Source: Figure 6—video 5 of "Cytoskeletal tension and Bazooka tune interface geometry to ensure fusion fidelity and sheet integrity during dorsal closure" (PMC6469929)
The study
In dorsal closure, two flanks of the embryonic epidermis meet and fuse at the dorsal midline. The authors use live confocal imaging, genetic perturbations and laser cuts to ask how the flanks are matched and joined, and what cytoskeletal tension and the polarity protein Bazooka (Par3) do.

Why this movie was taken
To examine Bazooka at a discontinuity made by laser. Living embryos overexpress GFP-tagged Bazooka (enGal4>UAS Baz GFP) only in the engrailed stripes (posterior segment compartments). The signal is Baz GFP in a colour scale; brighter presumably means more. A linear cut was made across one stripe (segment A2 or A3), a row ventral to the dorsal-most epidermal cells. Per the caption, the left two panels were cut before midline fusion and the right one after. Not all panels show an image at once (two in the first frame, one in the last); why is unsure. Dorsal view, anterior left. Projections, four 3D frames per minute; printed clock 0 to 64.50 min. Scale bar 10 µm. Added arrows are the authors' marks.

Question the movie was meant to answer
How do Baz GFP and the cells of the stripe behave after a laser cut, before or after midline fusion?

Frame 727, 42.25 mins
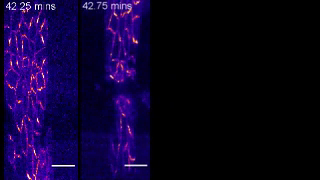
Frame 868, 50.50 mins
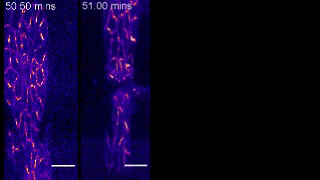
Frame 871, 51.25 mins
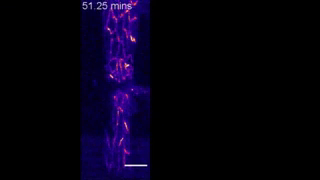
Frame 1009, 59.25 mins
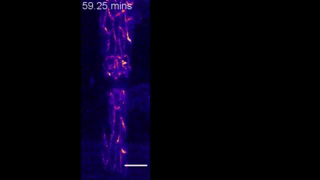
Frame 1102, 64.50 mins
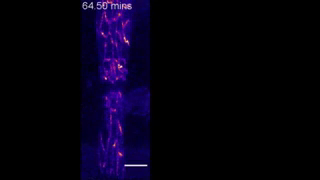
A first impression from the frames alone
Ventral wound-edge cell becomes polarised like a leading-edge cell: Baz GFP at the shoulders and in a rear cup, little on the wound face. Seen: an oblique Baz GFP contact a few µm behind the ventral wound face (36.75-42.75 min) shortens and turns into a compact, nearly transverse cup (from about 51-55 min to the end). Two shoulder spots remain and the wound-facing dome stays weak. The background and notes describe natural dorsal-most cells with lined lateral contacts, a curved ventral end and a bare dorsal end. Inference: the wound-edge cell may repolarise along its whole length, with a Baz-rich rear contact forming as well as a loss at the free face. Alternative: an ordinary rear junction turns into view as the cell changes shape.

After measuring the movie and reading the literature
Existing rear contact shortens behind one healing wound
Behind one laser cut in a fly embryo, a cell contact already carrying the polarity protein Bazooka shortens and swings crosswise, with only a small rise in Bazooka density that two of three uncut contacts nearly match, so it is not evidence that the wound-edge cell builds a new polarised rear.

The tests that would decide this cannot be run here: there is no membrane or E-cadherin marker, and the turning contact is seen in only one of three cut embryos. Everything below concerns one contact in one cell.

The ventral stump of the second unfused embryo ends in a domed tip. The first reader saw it take on the layout of a natural leading-edge cell: bare front, Baz GFP at two shoulders, and a Baz-rich rear cup arising from an oblique contact.

The description holds. The contact is 4-5 µm long and steep at first, about 2.8 µm and nearly transverse at the end. Late length is 0.71 of early length, whereas three of three uncut contacts in the stripe keep theirs. The dome apex is weak and the shoulders several-fold brighter.

The inferred rear formation does not follow. The contact is already visible from about 25 min, before the listed window. Its Baz density does rise: a first measure showed no trend, but a repeat with jittered ends gives an increase of about 25% on either brightness scale. Two of three uncut contacts rise by a similar, uncertain 14-18% on the inverted scale, and the rear contact is not separable from them. It does exceed the third, the next-row contact, by about half; that one dims. Shortening with much of the Baz retained would give such a rise without recruitment.

Nor is a rear cup special. Wide transverse Baz contacts are present before the cut, and one uncut hook further ventral is brighter than the wound cell's late cup. It is in the same stripe but not shown to be in the same row, so the first reader's second condition for refutation is only partly met. Natural dorsal-most cells have lined, curved rears in two of two other movies, judged by eye. Tilt is unlikely, because the next-row contact keeps its angle.

The best account is an existing junction shrinking and turning as the edge cell changes shape. Cell rounding, junction continuity and any mechanical cause are inferred. Neighbour exchange remains possible.

The source paper appears to show the same embryo with this contact unmarked, and says muscle contraction prevented analysis of remodelling. The nearest opened paper, PMC3994776, already reports shrinkage of junctions between wound rows one and two, and Baz breaks at their vertices; PMC4876545 reviews Par3 loss at wound edges. What is left as new is the turning of one contact. Several cuts with a membrane marker would be needed.

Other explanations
1) Active repolarisation with Baz recruited to the rear, about 10%. For: weak front plus shoulders resemble natural dorsal-most cells; density rises 25%, and 51% relative to the next-row contact. Against: contact present early, rise similar to 2 of 3 uncut contacts, an uncut hook is brighter. 2) Neighbour exchange, the late transverse piece being a new junction, about 10%. For: cannot be excluded without membrane; dense puncta near contact ends; the paper reports intercalatory movement in cut stripes. Against: gradual change in sampled frames. 3) Focus or projection tilt, about 5%. For: projection, near-resolution feature. Against: next-row contact keeps 61-73 deg and 3 of 3 uncut contacts keep their length.

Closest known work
PMC3994776 (opened), nearest: Drosophila embryo wounds; junctions linking wound rows one and two shrink 57% (E-cadherin-GFP); Baz-GFP breaks at 16 of 24 edge vertices; less shrinkage in bazooka mutants. Same: junction just behind the edge shrinks. Differs: those are cells anterior-posterior to the wound; here the cell is ventral to it, and the contact also turns. PMC4876545 (opened): review stating Par3 is lost from wound-edge adhesions, citing Pickering et al. 2013, not opened. Same: Baz-poor free edge. Left as new: only the turning of one contact in one embryo. PMC6469929: source paper, opened.

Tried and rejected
My first claim of flat density is withdrawn: jittering the ends showed a rise of 25-27% on both intensity scales. My first claim of a falling total is softened: 0.71 length times 1.25 density is about 0.9 of the early amount (arithmetic), close to conserved. Using the next-row contact as the only reference was rejected once two others rose. First crops missed the cell or panel and were redone. Searches for Baz at wound rears found no direct match.

